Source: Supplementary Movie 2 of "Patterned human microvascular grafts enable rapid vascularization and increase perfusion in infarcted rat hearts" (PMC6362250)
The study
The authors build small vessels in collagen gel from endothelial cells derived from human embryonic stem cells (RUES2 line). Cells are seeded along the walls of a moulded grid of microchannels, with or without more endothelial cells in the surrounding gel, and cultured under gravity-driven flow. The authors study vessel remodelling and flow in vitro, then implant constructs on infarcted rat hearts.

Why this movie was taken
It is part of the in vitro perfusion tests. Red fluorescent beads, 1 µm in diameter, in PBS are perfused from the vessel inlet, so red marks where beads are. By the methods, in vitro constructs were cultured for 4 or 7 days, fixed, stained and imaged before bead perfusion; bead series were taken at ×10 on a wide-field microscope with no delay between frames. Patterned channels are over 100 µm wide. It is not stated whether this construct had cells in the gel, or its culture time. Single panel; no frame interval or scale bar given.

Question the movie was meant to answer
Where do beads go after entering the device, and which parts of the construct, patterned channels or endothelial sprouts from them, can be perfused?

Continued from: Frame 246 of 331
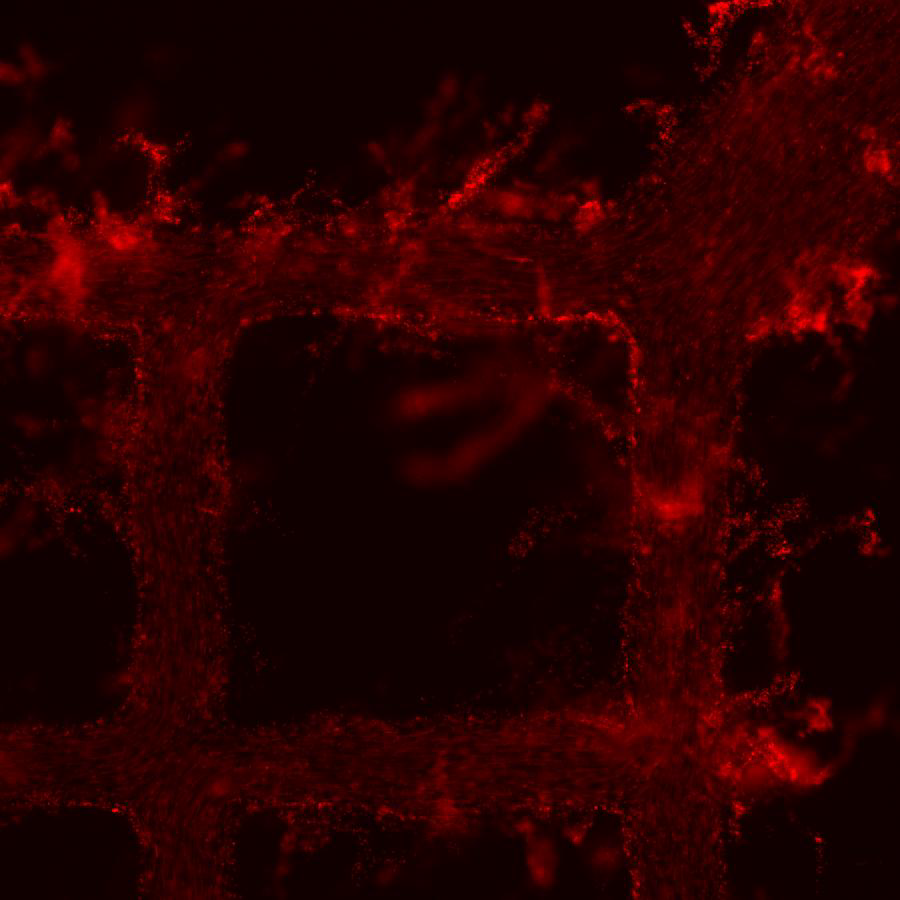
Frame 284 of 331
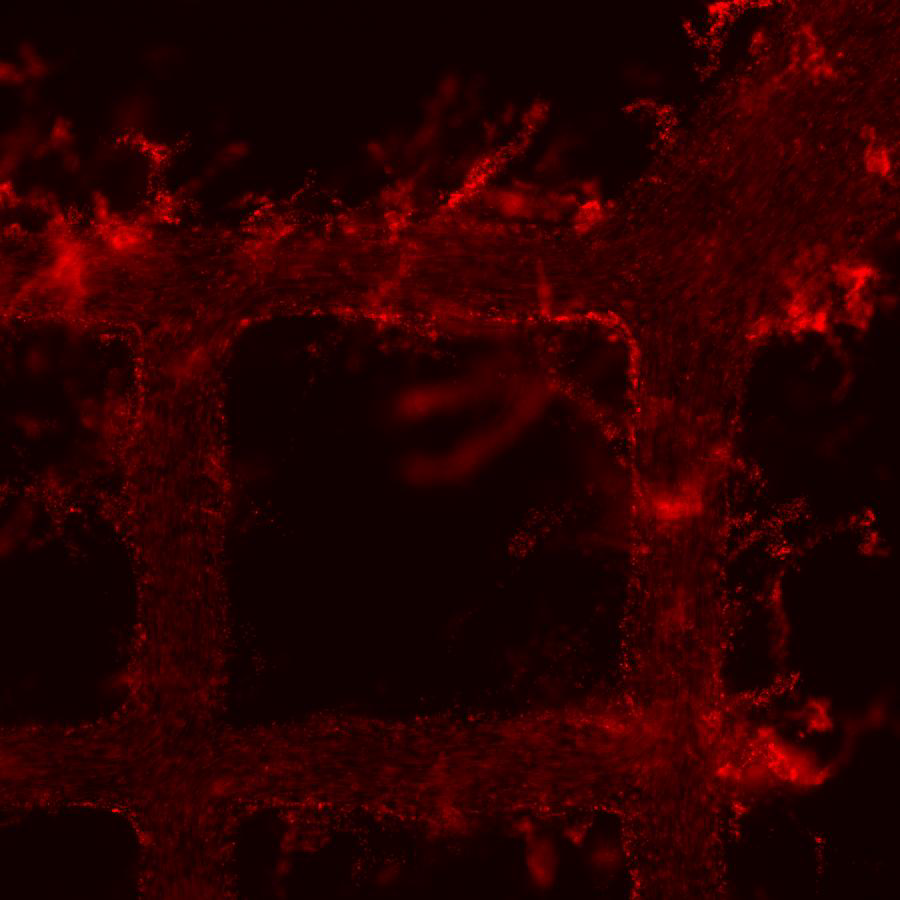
The network keeps its flow and continues to load slowly. The bead clump in the upper daughter channel was swept away while the faint band beside it stayed, confirming that this lumen is open and that the band is fixed. Another clump runs from the inlet through the upper channel at about three to four channel widths per frame (260-263), close to the speed of one that took the same route around frames 54-57. The channel flow has therefore not clearly slowed, even though some streaks look short and dot-like; beads moving slowly near the walls may add such dots.

The wall deposits still gain: the bead line on the gel corner brightens and extends faintly further down the daughter channel, fitting continued capture of beads from slow near-wall fluid. The fixed patch also brightens and holds its curved outline.

The oblique and forked sprouts keep their ends and gain signal, while a few beads still drift outward inside the oblique sprout and slow before the end. In the gel square the narrow bead track has lengthened slightly, its leading beads moving on past where earlier ones stopped. Open lumen therefore continues beyond the packed stretch, and fluid is still drawn along it. The gel between sprouts remains dark.

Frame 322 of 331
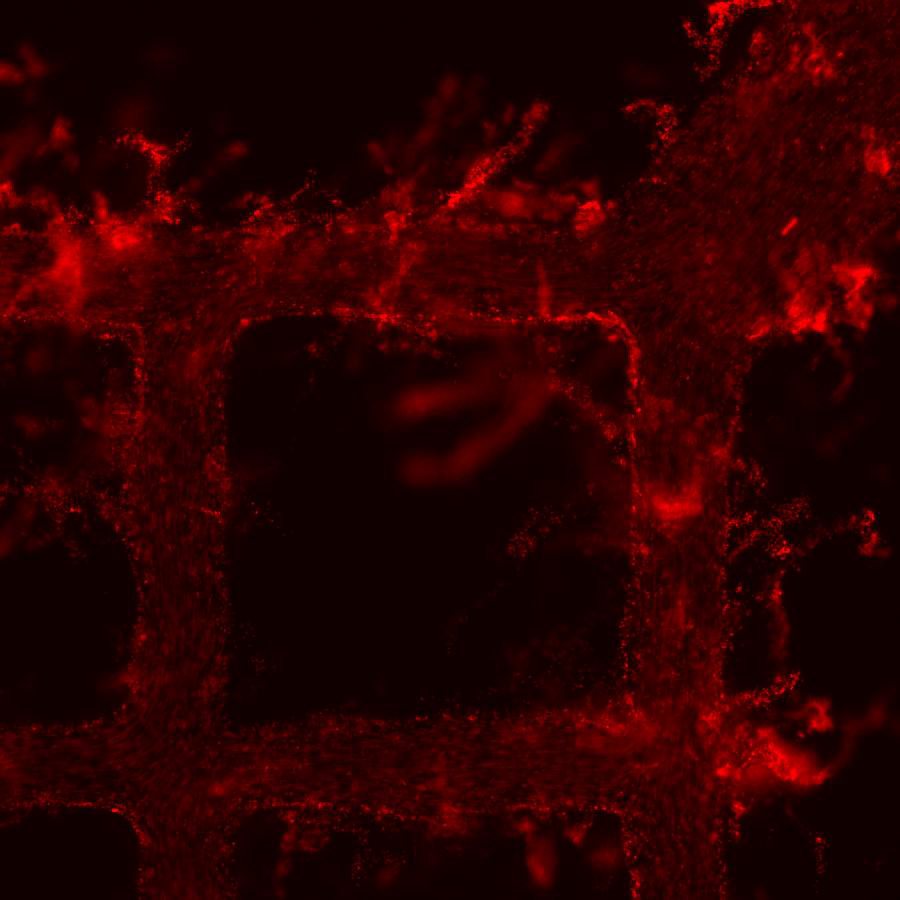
The network ends close to where it has been heading, conducting freely through the patterned channels while the side branches still take up beads slowly. Signal outside the channels rises by about 8%, nearly the same gain as in the previous interval, so loading has slowed but has not stopped. A clump travels through the upper daughter channel, down the far side channel and out on that side (317-321), again without crossing the stream from the other route. The new short streak in the inlet, lying along the flow beside the outer-wall cluster, is probably another clump in transit.

The bead line on the gel corner and the fixed patch, with its steady curved outline, gain a little more. The oblique and forked sprouts keep their ends, but beads still move outward in the oblique sprout and along the dotted track toward the fork, slowing as they go.

Overall, the patterned grid is perfusable, and many sprouts admit 1 µm beads and carry a weak flow along at least part of their length. Entry does not prove circulation: no sprout visibly carries beads from one channel to another. Dark gel shows only where beads did not collect, and may still contain closed or unconnected sprouts.

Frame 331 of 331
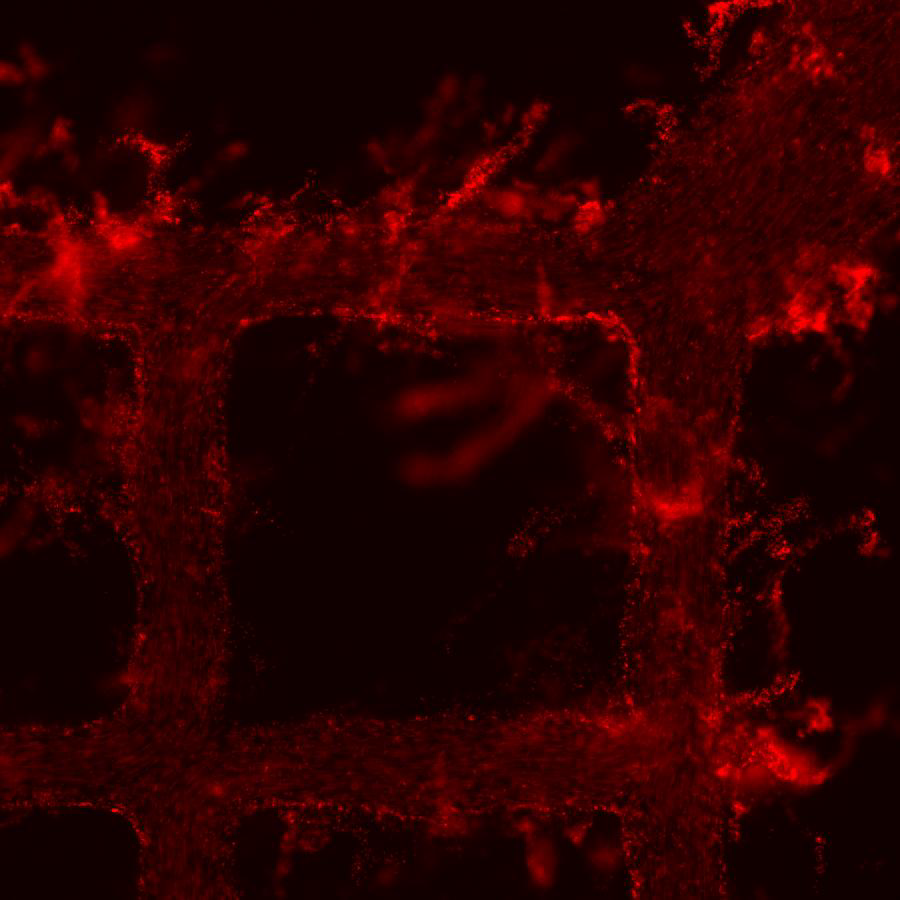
The patterned channels are still carrying flow as the movie ends. The inlet clump has gone: one frame later a similar streak lies well down the daughter channel beyond the fixed patch, and in each of the next two frames one lies further along the lower channel, heading away from the inlet side. The regular sequence makes this almost certainly one clump tracing the route around the gel square. It covers nearly five channel widths in the first frame, as fast as a clump on this route at frames 96-97, and about two per frame in the lower channel. It passes the patch freely, so the patch does not close the lumen. Its streak is longest in the daughter channel and shorter in the broad inlet and the lower channel, as expected if fluid speeds up on entering the narrower channel and slows where flow divides again.

The oblique and forked sprouts and the wall deposits keep their outlines. The contrast in speed is clear: beads cross the grid within a few frames, while most of those in the sprouts are held and the rest creep, still visible in the dotted track beside the fork, at about a hundredth to a few hundredths of a channel width per frame. This favours retention with slow seepage there over brisk circulation.

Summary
Human stem-cell-derived endothelial cells line a grid of wide channels in collagen gel and can send sprouts into the matrix. By the methods these cells are fixed, so the movie tests the vessels as passive plumbing. At frame 32 beads fill the inlet and begin to divide at the first junction. By 33 they have rounded most of the gel square, and by 34 they run through all four of its channels, reaching nearly full width within a few frames. The two streams meeting at the far corner turn aside without crossing, and later clumps from the two routes leave by different outlets, as expected of laminar flow. From about 35 beads enter side spaces that are probably open sprouts; the oblique sprout fills almost to its end by 46. Loading then continues to the end at a falling pace, mostly along existing paths. Beads inside several sprouts visibly drift outward and slow toward the ends. Beads also gather on the walls, especially the gel corner facing the inlet. Clumps show the channels flowing throughout, at similar speeds near frames 56 and 262.

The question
The movie answers it partly. Entry and distribution through the patterned grid are clear: beads divide at junctions, fill the channels and leave along several outgoing channels (32–34), with transit continuing to the end. Many side branches also admit 1 µm beads and carry a weak flow along part of their length, about a hundredth to a few hundredths of a channel width per frame once filled, against two to five for clumps in the channels. Through-perfusion of sprouts is not shown: none visibly passes beads from one channel to another, which favours blind or nearly closed ends with slow seepage. Without an endothelial marker, sprouts cannot be told with certainty from gel tears, and unperfused sprouts cannot be counted. In another collagen system whose sprouts joined two channels under a pressure difference, 1 µm beads did perfuse the capillary bed (PMC3514279), so bead size alone need not prevent it.

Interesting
1. Beads keep entering sprouts that seem to have no outlet, and decelerate along them. Fluid may leave through the wall into collagen, leaving beads behind; widening, packed beads or a path leaving the focal plane could add to the slowing. I am fairly sure of slow entry and retention, less sure of the cause. Following a bead pulse with bead-free PBS, then small dextran, with confocal imaging of the endothelium, would separate these.

2. Beads line the gel corner where the inlet stream divides (94–331). Slow near-wall flow probably favours capture, but a rough or damaged lining could do the same. The deposit is clear, its cause uncertain. Velocity mapping, reversing the flow and staining the endothelium would test this. In living culture the same site might experience unusual shear.

3. Inside the gel square, a forked sprout fills from the upper daughter channel, and a dotted track from the other daughter channel meets its base, where beads stall. They may be one bridge with similar pressures at its two ends, or two blind sprouts that overlap in depth. Confidence is low from one focal plane. Confocal imaging of the site and repeating perfusion with altered outlet pressures would distinguish these: a bridge should start to carry beads through.

